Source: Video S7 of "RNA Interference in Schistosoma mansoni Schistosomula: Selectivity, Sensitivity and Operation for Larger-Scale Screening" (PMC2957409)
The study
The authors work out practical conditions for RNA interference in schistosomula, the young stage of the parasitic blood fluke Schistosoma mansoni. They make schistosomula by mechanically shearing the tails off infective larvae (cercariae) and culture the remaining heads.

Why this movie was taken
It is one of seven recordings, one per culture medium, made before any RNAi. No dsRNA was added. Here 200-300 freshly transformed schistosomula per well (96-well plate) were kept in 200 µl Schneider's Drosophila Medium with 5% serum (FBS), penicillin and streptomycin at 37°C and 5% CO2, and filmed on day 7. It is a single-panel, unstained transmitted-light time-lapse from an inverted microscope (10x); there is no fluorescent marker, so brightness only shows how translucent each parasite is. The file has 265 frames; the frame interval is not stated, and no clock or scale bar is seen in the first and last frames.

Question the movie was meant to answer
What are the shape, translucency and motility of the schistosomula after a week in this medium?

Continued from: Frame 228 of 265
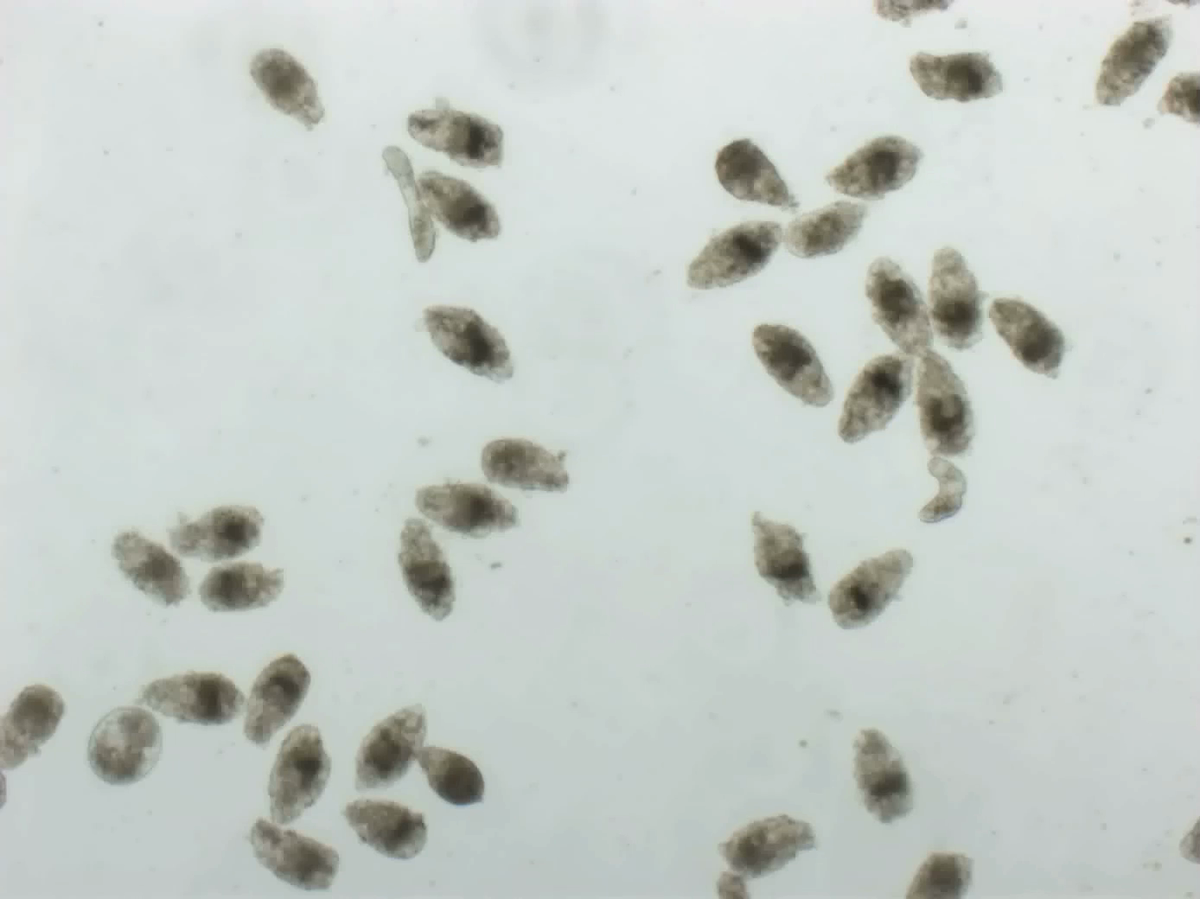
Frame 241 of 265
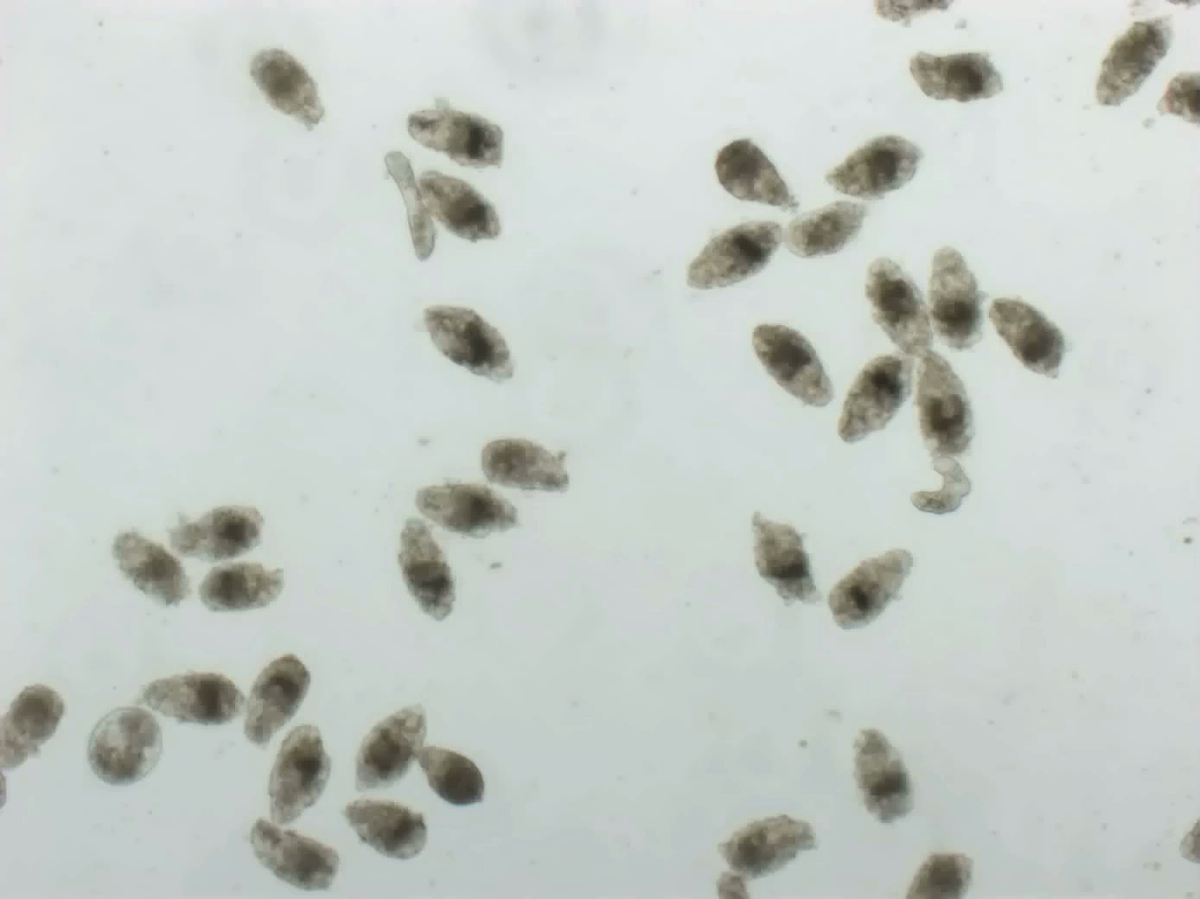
The curved larva bends again, tightening from its loosely kinked shape into a hook, so the partial release seen last time was a lull between contractions. Its free end swings outward and up, in the direction of its earlier C-curl. The movement is slight at first, then speeds up through the rest of the interval, and the free arm becomes longer and more nearly horizontal. Longitudinal fibres on the inner side of the bend are probably shortening, while circular fibres squeeze the free arm outward. The end at the opaque neighbour stays in contact, acting as a pivot whether or not it truly grips, and the larva again makes no headway. Repeating this bend suggests that its neuromuscular control still works.

The slender larva draws its front in further, shortening by about another 6% while its far end hardly moves, a continuation of its contraction.

The pale granular larva changes shape again by 1-2% with only a small turn, so its activity continues at a low level. The other granular larvae and the round, rimmed one show no contraction, and the neighbour touching the bending larva hardly shifts yet.

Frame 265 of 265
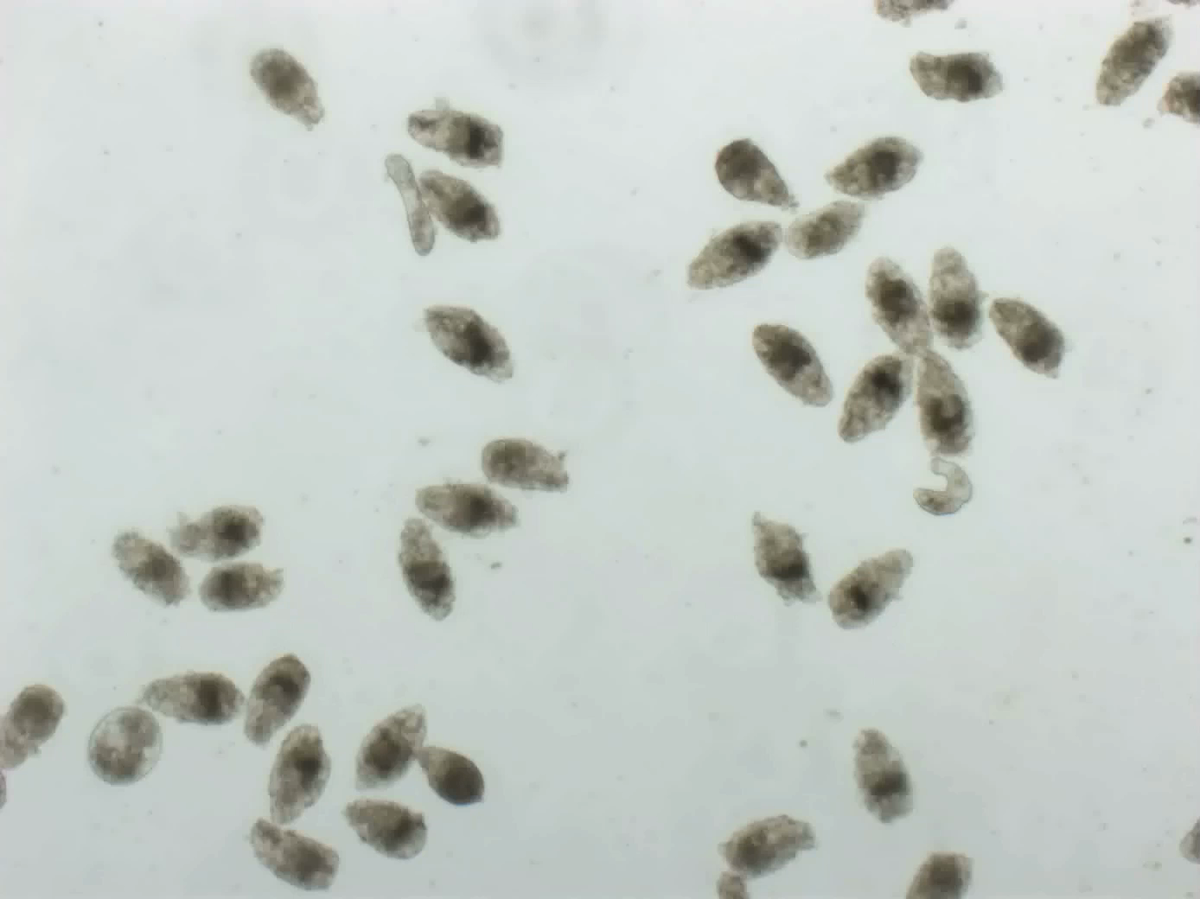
The curved larva completes the bend it had begun, curling back into a C much like its earlier one, so its body wall can bend, release and bend again. The closure takes only the first few frames, as the outstretched free arm draws in and turns up towards the end beside the opaque neighbour. The C then opens again steadily, and by the end the free arm has given back about two-fifths of its upward swing. Inner longitudinal fibres probably shorten quickly and then release slowly, as in the first curl. The touched neighbour is nudged by a fraction of a degree and settles back, so that end is the pivot, and the larva again gains no ground.

The slender larva goes on shortening by about 5%, now from both ends, and finishes roughly 30% shorter than at its longest. Longitudinal muscle is probably still contracting, not merely holding tone.

The pale granular larva keeps a small distortion and makes a further swing just before the end. No other granular larva contracts, and neither does the round, rimmed one. By the end of the movie, three of roughly 40 visible larvae have shown movement of their own: two translucent and smooth, and one plump and granular that twitches weakly. After a week, most of this culture is therefore probably dead or paralysed, though a granular look alone does not prove death, and one well without earlier days cannot show when or why the damage arose.

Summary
Schistosomula move by opposing circular and longitudinal body-wall muscles around fluid-filled tissue, beneath a tegument that maintains the body's volume and surface. In this day-7 culture, two smooth, translucent larvae of roughly 40 bodies clearly used this system, and one plump, granular larva probably used it weakly.

The curved larva probed with each end in turn (frames 1-42), curled into a C by frame 47, opened quickly and then slowly to a hook by about frame 118, rested, buckled around frame 180, and curled again to a peak near frame 245 before reopening in part. One-sided longitudinal shortening probably drove both curls. The slender larva lengthened by nearly a fifth between frames 51 and 65, shoved an opaque neighbour aside around frame 70, reshaped its ends and neck, then shortened from about frame 197 to the end, finishing roughly 30% below its greatest length. Neither larva crawled. The palest larva of a group of four granular ones swung by 4-6° near frames 87, 122, 180 and 206 and deformed by a few per cent, rocking the neighbour it met.

The other granular larvae and one round, rimmed body kept their shapes throughout; those beside a moving larva were pushed or tilted slightly. Times are frame numbers only, since the interval is unknown.

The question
The movie answers this partly. After a week, most schistosomula are plump, ragged, granular and opaque, with no movement of their own; two are smooth, translucent and intermittently motile, and one granular larva twitches. Frame 1 shows the shape and translucency classes, frames 47, 118 and 245 the curved larva's bending cycle, frames 51, 101 and 265 the slender larva's extension and shortening, and frames 116, 122 and 135 the granular larva's twitch.

In other cultures, dead larvae show massive granulation and an irregular tegument, while healthy week-old larvae are elongated, slender and clear inside (PMC6375649). Most of this culture is therefore probably dead or paralysed, but without a frame interval or viability stain, slow or rare movement cannot be excluded. The companion day-7 recording in Basch Medium 169 shows mostly slender, translucent, moving larvae, so the medium is a likely cause of the damage here. One field per medium cannot give a survival rate or prove this.

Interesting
1. The two clearly motile larvae are also much slimmer than the opaque ones. This fits normal development, since larvae surviving to one week in other cultures take on a longer, thinner lung-stage form (PMC6375649), while the plump ones may have died or stalled at the oval skin stage and degenerated. The association is clear, but two animals are few. Daily tracking of single larvae with a viability dye would show whether loss of movement comes before or after the failure to elongate.

2. One granular larva twitches repeatedly. It may be a dying larva with some nerve and muscle left, or a damaged one that could recover; dark, granular schistosomula that are motile and stain as alive are known from drug tests (PMC2910722). I have moderate confidence that the movement is its own, because it changes shape while its neighbour only turns. A live/dead stain and longer filming at higher magnification would test this.

3. The curved larva bends about the end touching an opaque neighbour and tilts that neighbour by up to about 2° as it curls, so the contact transmits force. That could be a sucker grip, stickiness or simple pushing. Confidence in a grip is low. A sucker or actin stain, and gently moving the neighbour, would test it.

4. One body is round with a clear rim, unlike the ragged majority, and stays stable throughout. Several similar swollen bodies appear in the companion RPMI 1640 recording, so it is probably a schistosomulum that lost control of its volume, a different route to death. Membrane dye, electron microscopy and shifts in medium osmolarity could test the cause.

